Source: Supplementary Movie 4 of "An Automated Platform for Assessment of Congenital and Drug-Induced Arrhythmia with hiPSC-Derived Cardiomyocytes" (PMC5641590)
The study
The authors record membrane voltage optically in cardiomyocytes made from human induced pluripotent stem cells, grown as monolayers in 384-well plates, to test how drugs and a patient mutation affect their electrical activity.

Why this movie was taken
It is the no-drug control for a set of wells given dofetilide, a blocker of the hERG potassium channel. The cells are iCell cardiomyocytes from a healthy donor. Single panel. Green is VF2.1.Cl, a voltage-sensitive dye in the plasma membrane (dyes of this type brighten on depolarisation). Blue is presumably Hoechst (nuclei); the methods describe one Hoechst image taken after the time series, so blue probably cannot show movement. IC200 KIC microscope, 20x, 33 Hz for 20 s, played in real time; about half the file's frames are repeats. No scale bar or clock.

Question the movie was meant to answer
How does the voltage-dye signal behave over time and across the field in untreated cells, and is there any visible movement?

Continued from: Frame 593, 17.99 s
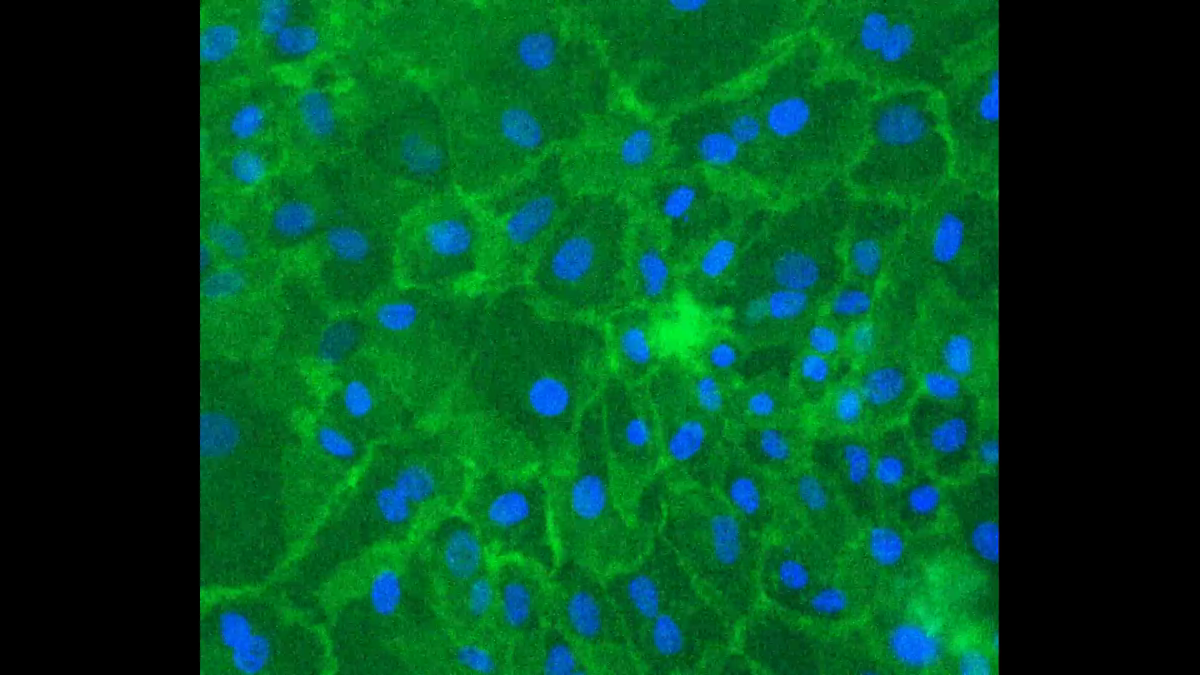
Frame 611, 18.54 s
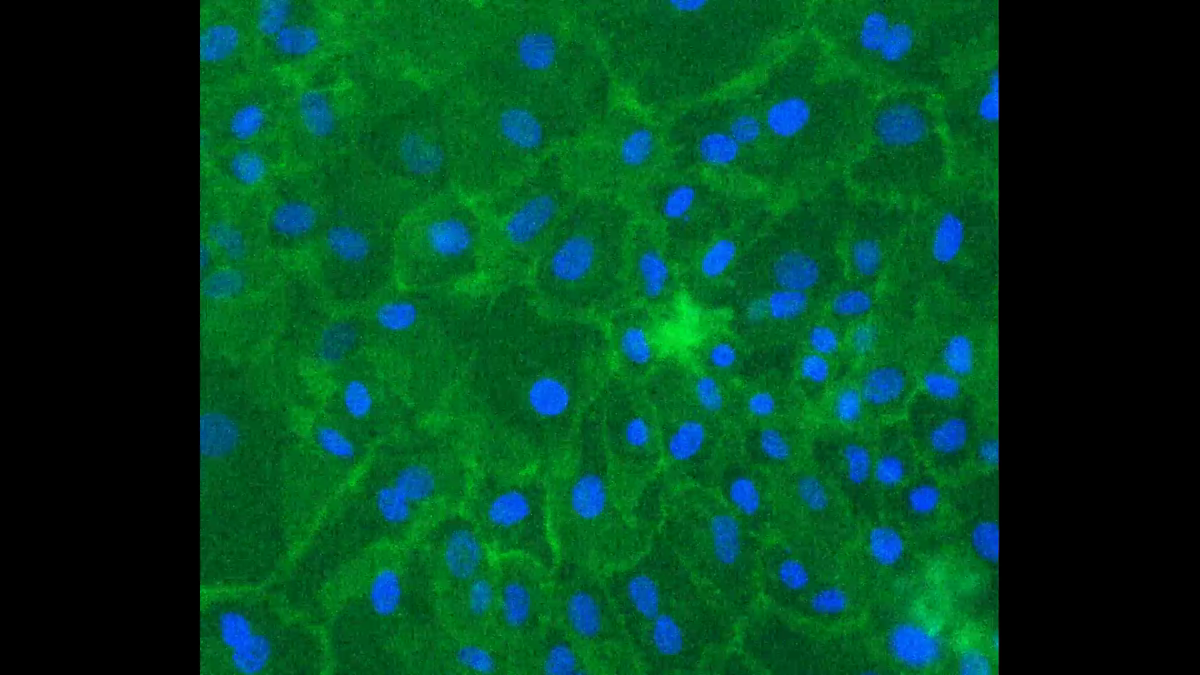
The sheet contracts on its plateau and then repolarises. VF2.1.Cl starts to decline soon after its peak at 17.99 s, keeps about 80% of its rise at 18.15 s and 65% at 18.35 s, then falls steeply through half at about 18.45 s and is close to rest by about 18.55 s. A sloping plateau followed by a fall of roughly 0.1 to 0.15 s is consistent with calcium current waning and potassium currents, probably including IKr, then taking over. Depolarisation lasts about 0.5 s to half and 0.6 s to near-complete repolarisation, and ten repolarisation cycles since 2.11 s average about 1.63 s, so this late beat shows no visible lengthening. The crowded cells dim with the rest, and no rebound suggests an early afterdepolarisation.

Outlines across the field, including the crowded region and the elongated cells below the dense central patch, are most displaced near 18.2 s. They are halfway back by about 18.5 s and about 70% of the way back at 18.54 s. Shortening therefore peaks while the membrane is depolarised and unwinds almost in step with repolarisation.

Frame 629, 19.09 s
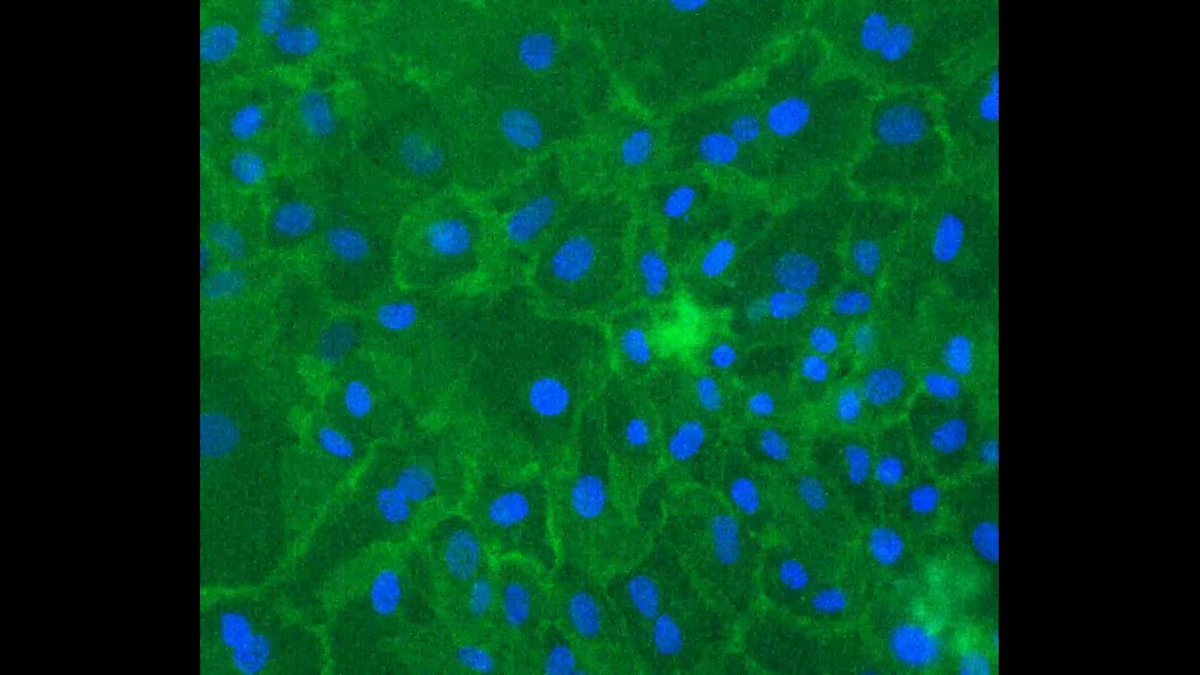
The sheet finishes its mechanical relaxation and enters diastole. About 30% of the contraction remains at 18.54 s; most of it is gone by about 18.65 s, as the last of the repolarisation completes, and a slight residue fades by 19.09 s. The bent, bunched borders of the elongated cells below the dense central patch lengthen back as part of this, and the edge of the large pale cell may shift through passive recoil as its neighbours release it.

The relaxation is probably driven by calcium being pumped back into the sarcoplasmic reticulum and extruded by sodium–calcium exchange. It trails the voltage by only about a tenth of a second, so excitation and mechanics end almost together. The motionless nuclei do not contradict it, being probably a still.

VF2.1.Cl reaches its minimum near 18.8 s and has begun a very slight rise by 19.09 s, the early part of slow diastolic depolarisation. No afterdepolarisation appears in crowded or flatter regions. At the established period of about 1.63 s, the next beat is due near 19.6 s, so this quiet fits the steady rhythm.

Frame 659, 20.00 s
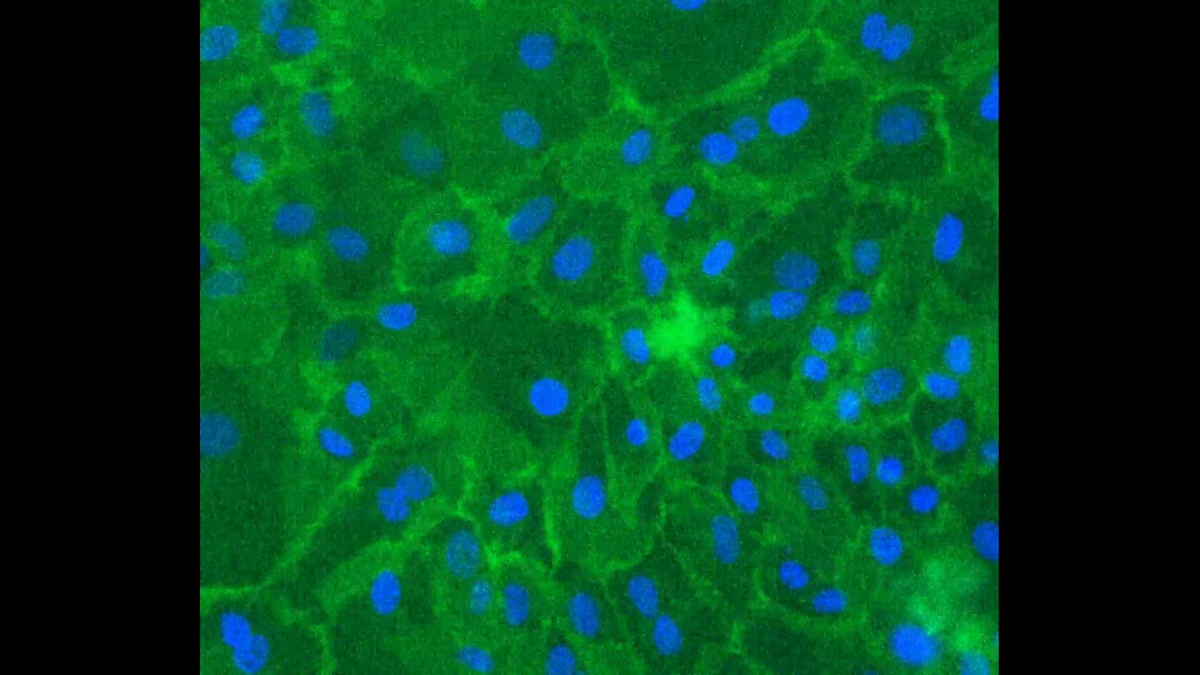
The sheet fires its last captured action potential and is still depolarised and contracted when the recording ends. VF2.1.Cl creeps up through late diastole, jumps between 19.51 and 19.57 s, declines from about 19.7 s and still holds roughly 60% of its rise at 20.00 s. This last duration is therefore cut off. Eleven upstroke cycles since 1.61 s average about 1.63 s, near 37 beats per minute, so the beat arrived on schedule, as expected of one stable pacemaker drive in a coupled sheet with hERG unblocked.

Outlines are near rest at 19.57 s, most displaced near 19.75 s, and about 40% of the way back at 20.00 s. The recording thus captures this beat's peak shortening but not the end of its relaxation.

Overall, these untreated cells depolarise together, repolarise in a regular rhythm and show no afterdepolarisations at this sampling. Every upstroke is followed by a contraction that peaks on the plateau. It is small, but reaches most of the field and is greatest in flatter cells far from the crowded region.

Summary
The sheet behaves as one electrically coupled, beating tissue with a steady rhythm. The recording opens on or very near an upstroke, and that beat repolarises by about 0.65 s. Twelve more action potentials follow, with upstrokes from 1.61 to 19.54 s. The mean period is about 1.63 s, near 37 beats per minute, and the last beat is cut off at 20.00 s.

VF2.1.Cl rises within about 0.06 s, declines along a sloping plateau, then falls steeply. Depolarisation lasts about 0.5 s to half and 0.6 s to near-complete repolarisation. In cardiomyocytes generally, sodium current drives the upstroke, L-type calcium current holds the plateau, and potassium currents including hERG's IKr end it. The dye cannot separate these currents. Between beats the signal creeps up by about 7–9% of an action potential, probably slow diastolic depolarisation, without visible afterdepolarisations.

Every action potential is followed by a contraction. Outlines start to move within about 0.1 s, are most displaced at about 0.25 s, while the membrane is depolarised, are half back at 0.5 s and close to rest by 0.7 s. The slow dimming of VF2.1.Cl, about 1.5% overall, is probably bleaching.

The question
The movie answers the voltage part clearly. VF2.1.Cl brightens and dims across the whole field with every beat, with no missed or extra ones and no resolvable front. At 4.92 and 14.71 s the field is caught partway up an upstroke, and crowded and flat regions stand at similar levels.

The movement part is also answered: yes. Membrane outlines shift and return with every beat, in different directions in neighbouring areas, so it is not stage drift. It is not a brightness effect either, since the dye peaks while the outlines are still near rest. The most mobile borders travel about a tenth to a fifth of a nucleus's width; typical ones move only a few hundredths. The nuclei stay still, but as a probable single image they report nothing about movement. Local durations may be slightly distorted where borders slide. In the paper's companion movie of 3.7 nM dofetilide, some depolarisations last several seconds with secondary re-brightenings, unlike anything here.

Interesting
First, displacement is uneven although the whole sheet fires. It is largest in flatter cells far from the crowded region, where some areas move toward each other, and smaller among the crowded cells. Some cells probably pull while others are stretched; better-aligned myofibrils or weaker attachment could explain it. Confidence that the difference is real is high; in the cause, low. Sarcomere staining, calcium imaging and blebbistatin to block myosin would test this.

Second, the slow diastolic rise appears across the field, not in one spot. Either many cells pace themselves, or gap junctions spread one site's depolarisation. Confidence in the rise is high; in its origin, low. Faster imaging of a wider field, a gap-junction blocker and ivabradine to block the funny current would help.

Third, the broad pale cell around the large round nucleus pulses in step by about 10% of its brightness, against about 13% for the field. Both dense patches pulse too. All may therefore include excitable or coupled membrane, though light from active neighbours could explain part of it. Confidence is moderate to low. Confocal sectioning, troponin staining and a viability dye would separate these explanations.

